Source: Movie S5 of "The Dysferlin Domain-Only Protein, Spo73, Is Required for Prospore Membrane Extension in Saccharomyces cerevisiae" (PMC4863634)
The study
The authors study sporulation of the budding yeast Saccharomyces cerevisiae, in which a diploid cell makes spores inside itself. New double membranes, called prospore membranes, form in its cytosol during meiosis II and normally enclose the daughter nuclei to make spore precursors. The authors delete genes and compare the mutants with wild type by live fluorescence imaging.

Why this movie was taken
It shows a spo73∆ cell (strain TC545, both copies of SPO73 deleted); a companion movie shows wild type. Green is GFP-Spo20(51-91), a lipid-binding domain that marks prospore membranes; red is Htb2-mCherry, a tagged histone 2B that marks nuclei. It is a single panel with both colours merged. Cells had been in sporulation conditions for 6.5 h before filming, at 28 °C. Each frame is a projection of a z-stack, one every 2 min; the printed clock gives minutes from the start of observation (0 to 110). The first frame carries a text label. No scale is given for the movie.

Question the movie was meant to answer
In a cell lacking Spo73, how do the prospore membranes and the nuclei behave relative to each other over time?

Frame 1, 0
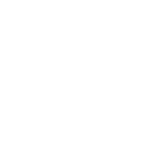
The cell is at the start of meiosis II and has begun building one prospore membrane at each of its four spindle poles. Htb2-mCherry marks two chromatin masses, presumably the products of meiosis I within a still continuous nuclear envelope, since yeast meiosis is closed. GFP-Spo20(51-91) marks four compact foci, two flanking each mass on opposite sides, as expected for the ends of two meiosis II spindles, although the spindles are unlabelled.

In wild type, the outer plaque of each spindle pole body is remodelled at this stage to dock secretory vesicles, which fuse into a small double-membrane cap. The Spo20 fragment binds acidic lipids, notably phosphatidic acid, in that membrane. The cap then expands along the nuclear envelope, guided by septins and a leading-edge protein coat at its rim, as anaphase II pulls a chromatin set into it. Closure behind the nucleus makes a spore precursor, and wall material is later laid down between the two membranes.

Four foci at the expected places show that initiation does not require Spo73. The experiment therefore tests the later steps: whether the membranes lengthen, take the right shape, stay with their nuclei and enclose them. None of these can be judged yet, as neither chromatin mass has divided.

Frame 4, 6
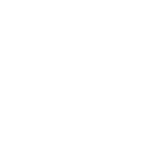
The cell is entering anaphase II while its prospore membranes grow at the poles. Both Htb2-mCherry masses stretch and taper toward their paired membranes, which move apart, by well over half on one nucleus and by roughly a third on the other. The unlabelled spindles are probably elongating inside the nuclear envelope, carrying their poles and attached membranes outward. Neither chromatin mass has split.

The membranes are enlarging without Spo73, as vesicle fusion would predict. The brightest becomes a short bar across its spindle axis, then shows two lobes, probably the edges of a shallow cap seen side-on. The others broaden less, and all four still sit at the nuclear tips rather than extending along the sides.

GFP-Spo20(51-91) also marks smaller, changing spots away from the poles. These may be clustered precursor vesicles or detached membrane; one was already faintly present at the start, and they cannot yet be attributed to losing Spo73.

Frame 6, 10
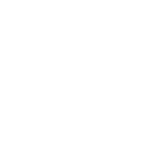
The two meiosis II nuclei are pivoting inside the cell while their spindles, still unlabelled, probably lengthen only a little further. One pole of each nucleus has swung toward the other, so the Htb2-mCherry masses form a V whose broad ends nearly touch, although overlap in the projection could exaggerate this. Pole-to-pole spacing rises by less than a tenth on each nucleus, much slower than before, and neither mass has visibly split.

The prospore membranes ride with their poles through this reorientation, so their anchorage holds without Spo73 so far. The pair at the converging poles remains brightest, as short bars or blobs, while one at the open end has condensed into a brighter spot. None reaches along its nucleus, so growth still looks confined to caps.

One pole membrane has come close to an extra GFP-Spo20(51-91) spot, with faint signal between them. This might be membrane joining, but proximity in projection cannot show fusion. Other faint patches away from the poles persist or change.

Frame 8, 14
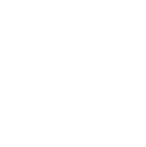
The two spindles, still unlabelled, probably resume lengthening as the nuclei swing out of the V. Pole-to-pole spacing rises by roughly 15% on each nucleus, so the slowdown in the last note was not the end of elongation. The Htb2-mCherry masses pass through near-parallel and then lean together at the formerly open end. Rolling of the cell could contribute to this apparent swing. Chromatin thins toward the poles, especially at that end, but neither mass has clearly split.

The prospore membranes again travel with their poles. The two at the newly converging end now touch in projection, which does not show fusion. The spot beside one of them no longer resolves separately, and that membrane is larger and brighter, so it probably gained this material, though overlap remains possible. All four membranes are still compact, and none clearly extends along its nucleus. A separate GFP-Spo20(51-91) spot persists beside one nucleus, away from the poles.

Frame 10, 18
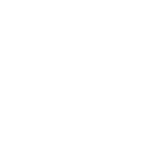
The meiosis II nuclei have reached a pause in elongation. Pole-to-pole spacing ends within about a tenth of its earlier value on both, so the unlabelled spindles are probably near full length or foreshortened by tilt. Both Htb2-mCherry masses tilt the same way by about 20°, and neighbouring cells shift too, so cell rolling may explain much of this turn. The chromatin is uneven: one mass is a long strand, the other mostly sits away from the touching poles, with a thin extension toward them. Neither has clearly separated into two sets.

The two touching prospore membranes merge into one outline and then show two lobes again, so overlap is more likely than fusion. At the opposite poles the membranes draw closer, one now oval and the other broad, with faint signal between them. The small spot beside the latter no longer resolves separately and may have joined it. All four still lie at the tips, without enclosing chromatin, and the detached spot persists.

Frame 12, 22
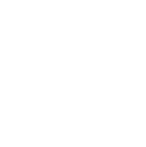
The two nuclei hold their length while their prospore membranes thicken at the tips. Pole-to-pole spacing stays within about a tenth on both. The nuclear axes turn by almost another 20°, and the detached GFP-Spo20(51-91) spot and a fainter one on the opposite side move round with them. That rigid rotation favours the whole cell or its contents turning over spindles pivoting independently.

All four membranes appear broader, gradually rather than in a step. One at the closer-set pair becomes rounder and patchy, and its neighbour gains a dim skirt on its outer side. Vesicle fusion probably still adds membrane without Spo73, though rotation also changes the view. The growth looks more like swelling in place than a tube lengthening along the nucleus. That is not yet a defect: in the companion wild-type cells, membranes are also small and compact or round at the nuclear tips while the chromatin still spans between them, and lengthen only later.

Htb2-mCherry now forms two roughly parallel strands, still undivided and mostly between the membranes. Overlap at some tips could mean chromatin entering the caps, or only projection. The detached spot is brighter and more compact, but has not joined a pole membrane.

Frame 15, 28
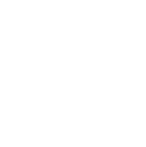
The chromatin is drawing toward the two ends of the cell, while the prospore membranes stay compact and come to lie mostly beside it. The parallel Htb2-mCherry strands give way to one concentration near each membrane pair with a thinner region between. This is the best sign so far of anaphase II segregation, although four separate sets cannot be counted and tilting could also thin the middle. Spacing between the two membrane pairs hardly changes, so little further spindle elongation is evident.

At one end, the two membranes merge into one rounded outline and their overlap with chromatin shrinks to the facing edge. At the other, one membrane now sits farther from the chromatin than its partner. The membranes have probably gained area without yet extending around the nuclei, though loss of anchorage or rolling could also explain these offsets. Compact membranes at the chromatin ends do not by themselves show a defect, because the companion wild-type cell looks similar while a chromatin strand still joins its two ends. Fusion of the merged pair is unproven.

The detached GFP-Spo20(51-91) spot persists but shifts relative to the membranes, so rigid rotation alone no longer explains the motion. A fainter spot blurs into a dim skirt beside the merged pair.

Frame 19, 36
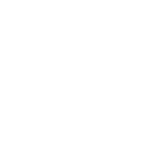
The prospore membranes are rounding into small, partly hollow-looking compartments as most chromatin clears the middle of the cell. Htb2-mCherry first forms a thin strand between the ends, then leaves only a faint bridge, strengthening the case for anaphase II segregation, although four sets still cannot be counted. Spacing between the membrane pairs changes little, so chromatin is probably moving toward largely stationary poles.

At both ends the paired membranes separate. The pair that had merged resolves into two, so that merger was probably overlap. GFP-Spo20(51-91) becomes dimmer and less uniform, as if lipid were spreading over more area, though bleaching or defocus could contribute. More chromatin now overlaps some membranes, possibly the start of capture, but much remains beside them and projection cannot establish enclosure. Without Spo73, the membranes still look rounded rather than extended along the nuclei.

The brightest detached spot dims and several small ones persist, so some marked membrane remains outside the four main membranes.

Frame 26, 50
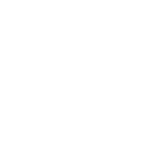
The cell has completed meiosis II chromatin segregation, but its prospore membranes are losing register with the nuclei instead of retaining them. The Htb2-mCherry bridge fades out by about clock 44, and each end now holds two chromatin masses, so four sets can finally be counted.

The apparent capture suggested at clock 36 does not last in this view. At 38–42, chromatin overlaps three membranes and lies well within the outlines of two; from about 46 it shifts to their sides and by 50 it lies largely outside. In the companion wild-type cell, chromatin stays within enlarging membrane outlines at both ends after its bridge is lost. The fourth membrane widens by roughly a fifth into a smooth sphere with no visible chromatin, adjacent to two nuclei. It has probably rounded up empty; whether it has closed cannot be resolved.

The other three membranes dim into patches and haze from about 48, one leaving a bright spot. The area of their signal does not shrink while the sphere stays crisp, so they are more likely tilting out of focus than collapsing, and the same tilt could exaggerate the chromatin shift. Small detached spots persist between the two ends until about 46. Without Spo73, membrane growth and nuclear division proceed, but extension around the nuclei is probably failing.

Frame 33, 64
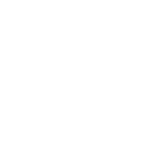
The cell's prospore membranes resolve as four rounded compartments, mostly offset from its four nuclei and perhaps still widening. The three membranes that had dimmed fade further until 54, then return as discs about as wide as the persistent sphere. Most of that change comes in one 2 min step, at clock 56, too fast for regrowth. As chromatin sharpness changes too, they have probably swung back into focus as the cell moved.

One disc overlaps chromatin at 56 but lies beside it by 60. The outermost disc sits between two nuclei and meets Htb2-mCherry only near its edge until 60; by 62–64 one of them lies inside its outline, about two-thirds of the way from centre to rim, and the other overlaps the edge of the next disc. Failed capture is therefore clear only for the sphere, which still excludes visible chromatin; elsewhere projection leaves it open. The sphere ends up to a tenth wider, so it may still be gaining membrane. Two neighbouring discs draw together and touch by 64, though fusion is unproven. Bright GFP-Spo20(51-91) spots on some discs may be membrane folds or attached vesicles.

Without Spo73, membranes probably still expand, but round up instead of extending around nuclei.

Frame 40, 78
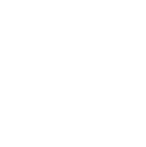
The cell has finished segregating its chromatin, but its four prospore membranes still widen as rounded compartments, with no sign of extension around the nuclei. The original sphere gains roughly another tenth in diameter, and the other three widen by a few percent to about 15%. Continued membrane addition is the likely cause, though swelling could contribute. The sphere still excludes visible chromatin, and from about clock 70 its GFP-Spo20(51-91) rim is clearer, as expected for a hollow compartment. Its growth makes early closure less certain; in cells lacking Spo73's partner Spo71, the small membranes do not close prematurely (PMC10890087).

The two nuclei near that sphere slide gradually toward the neighbouring membrane, moving about twice as far as the sphere does. By 76–78 one Htb2-mCherry mass overlaps that membrane's edge. The nucleus more probably lies above or below the membrane than inside it, and cell rolling could contribute. Either way, these nuclei do not keep a fixed position against the membranes, consistent with lost or weak attachment.

At the other end, one nucleus stays inside the outermost disc's outline, its distance from the centre fluctuating between about half and three-quarters of the radius. The two touching discs remain in contact with a bright shared border, which argues against fusion so far. A small spot on one of them is no longer distinct after 68, its fate unclear.

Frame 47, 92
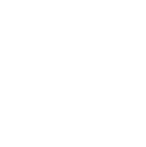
The four prospore membranes largely stop widening and keep their rounded form, but the nuclei at one end no longer lie clearly beside them. Between about 82 and 92, one Htb2-mCherry mass goes from nearer a membrane's edge to close to its centre, mostly because that membrane slides over it. The nucleus over the outermost membrane also moves inward, from over half of the radius to about a third. These two nuclei may be inside, or merely above or below the membranes.

Projection is the likelier explanation, because the empty sphere shifts slightly the opposite way over part of this period and the other two nuclei draw together into one outline, as the cell rolling would produce. One of that pair now lies partly over the neighbouring membrane. Late engulfment would need membranes that are still open, yet none elongates and the sphere's size is steady.

The sphere still excludes chromatin. The other three membranes now form a touching row, with GFP-Spo20(51-91) brightest at their contacts, as expected for adjoining or overlapping membranes rather than fused ones.

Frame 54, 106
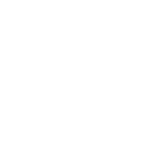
The cell has reached a stable endpoint: over these 14 min its prospore membranes neither grow nor elongate. The empty sphere holds its diameter within a few percent and still excludes Htb2-mCherry, so at least this membrane has failed to capture a nucleus. The two nuclei nearest it remain bunched outside it, the nearer one mostly clear of the neighbouring membrane and the other lying partly within its outline.

At the other end, both nuclei now lie near the centres of their membranes' outlines, the outermost having edged inward. This lasting overlap leaves enclosure possible, but the whole cell mostly drifts as a unit, along with its neighbours, so little relative motion tests it. The three touching membranes lose some rim definition and their contacts blur, more likely from defocus than from fusion.

In the companion wild-type cells, membranes become elongated before rounding up. Here no elongated stage is seen, matching the terminally smaller, never tubular membranes reported for spo73∆ (PMC4659569). Whether too little lipid or poor shaping of the membrane is responsible cannot be told from this cell.

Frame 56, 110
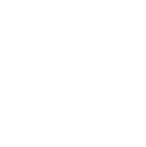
The system stays at its endpoint over these last 4 min. The empty sphere keeps its diameter and still excludes Htb2-mCherry. The two bunched nuclei keep their place beside it, one mostly outside all membranes and the other partly within the neighbouring outline. At the other end, both nuclei stay near the centres of their membranes' outlines, so whether they are enclosed remains unresolved.

Overall, this spo73∆ cell starts four prospore membranes and segregates its chromatin into four sets, yet its membranes stay round as they grow and at least one is left without a nucleus.

In other work, Spo73 forms an adaptor complex with Spo71 that places the lipid-transfer protein Vps13 on the prospore membrane, at contacts with the endoplasmic reticulum (PMC8372973). Loss of Spo73 might therefore limit the lipid available for extension, or its coupling to membrane shape; this movie cannot separate these. The companion wild-type movies, in which membranes elongate and chromatin comes to lie within several of them, support linking the failure to the missing protein.

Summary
A sporulating yeast cell must coordinate two processes. Meiosis II segregates chromatin into four sets, while vesicles fuse at each spindle pole into a prospore membrane, which in wild type extends around its nucleus and closes.

This spo73∆ cell starts both. At clock 0, four GFP-Spo20(51-91) foci flank two Htb2-mCherry masses. Through 6–22, the nuclei elongate and swing, and the growing membranes travel with their tips without clearly extending along their sides, much as in wild type at this stage. From 28 to 44, chromatin draws to the two ends and the bridge between them fades out; by 50, four sets can be counted. The membranes round up meanwhile, and apparent capture at 38–42 does not last in this view.

From about 50, one membrane is a smooth sphere without visible chromatin, and from 56 all four show as rounded discs. They never elongate, but they keep widening: the sphere gains about a fifth in diameter between 50 and 80, then holds steady to 110. Two nuclei bunch beside the sphere, one mostly outside all membranes, while the other two come to lie near the centres of membrane outlines. Spo73 is thus dispensable for initiation and segregation here, but probably needed for extension around nuclei.

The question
The movie answers this partly. Membranes and nuclei begin together, with each membrane at a nuclear tip (0–22), then lose register as the membranes round up (28–50). Failed capture is clearest for the sphere, which excludes Htb2-mCherry from about 50 to 110. With one membrane empty, at least one of the four nuclei is probably unenclosed, most likely one of the two beside it.

The other two nuclei remain unresolved. They move from the edges of their membranes near 60 to close to the centres by about 100, but a z-projection cannot separate inside from above or below. Closure cannot be seen either. In the companion wild-type movies, membranes also begin as compact foci or small rounds at the nuclear tips, but then lengthen before rounding up, and chromatin lies within several of them; one wild-type nucleus also appears beside a membrane, so position alone is not decisive. The missing elongated stage is the firmer difference, and published spo73∆ cells show it too (PMC4659569). This is one cell.

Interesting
1. The sphere widens by about a fifth over half an hour and then stays steady for another half hour without a nucleus. Membrane addition and rounding may therefore not require nuclear capture. The growth is well supported; whether it reflects added membrane or swelling, and when the sphere closes, are guesses. Timing the disappearance of tagged Don1 from the leading edge, or photobleaching exchange of a cytosolic reporter between sphere and cytosol, would test closure.

2. The membranes follow the nuclear tips through large swings before 22, then become offset from about 28. Pole attachment may form normally and later weaken, or the poles may stay attached while chromatin lies to one side. I am moderately sure of the offset, but not its cause, since cell rolling also changes the overlap. Labelling the spindle pole body (Spc42) and its meiotic outer plaque (Mpc54) with the membrane would separate these.

3. Extra GFP-Spo20(51-91) spots persist away from the poles until about 46, and one may join a membrane near 14. They could be vesicle clusters awaiting delivery or detached membrane. Their presence is clear, their identity uncertain. The companion wild-type cell has a few as well, so they need not come from losing Spo73. Counting them in both strains and correlative electron microscopy would help.

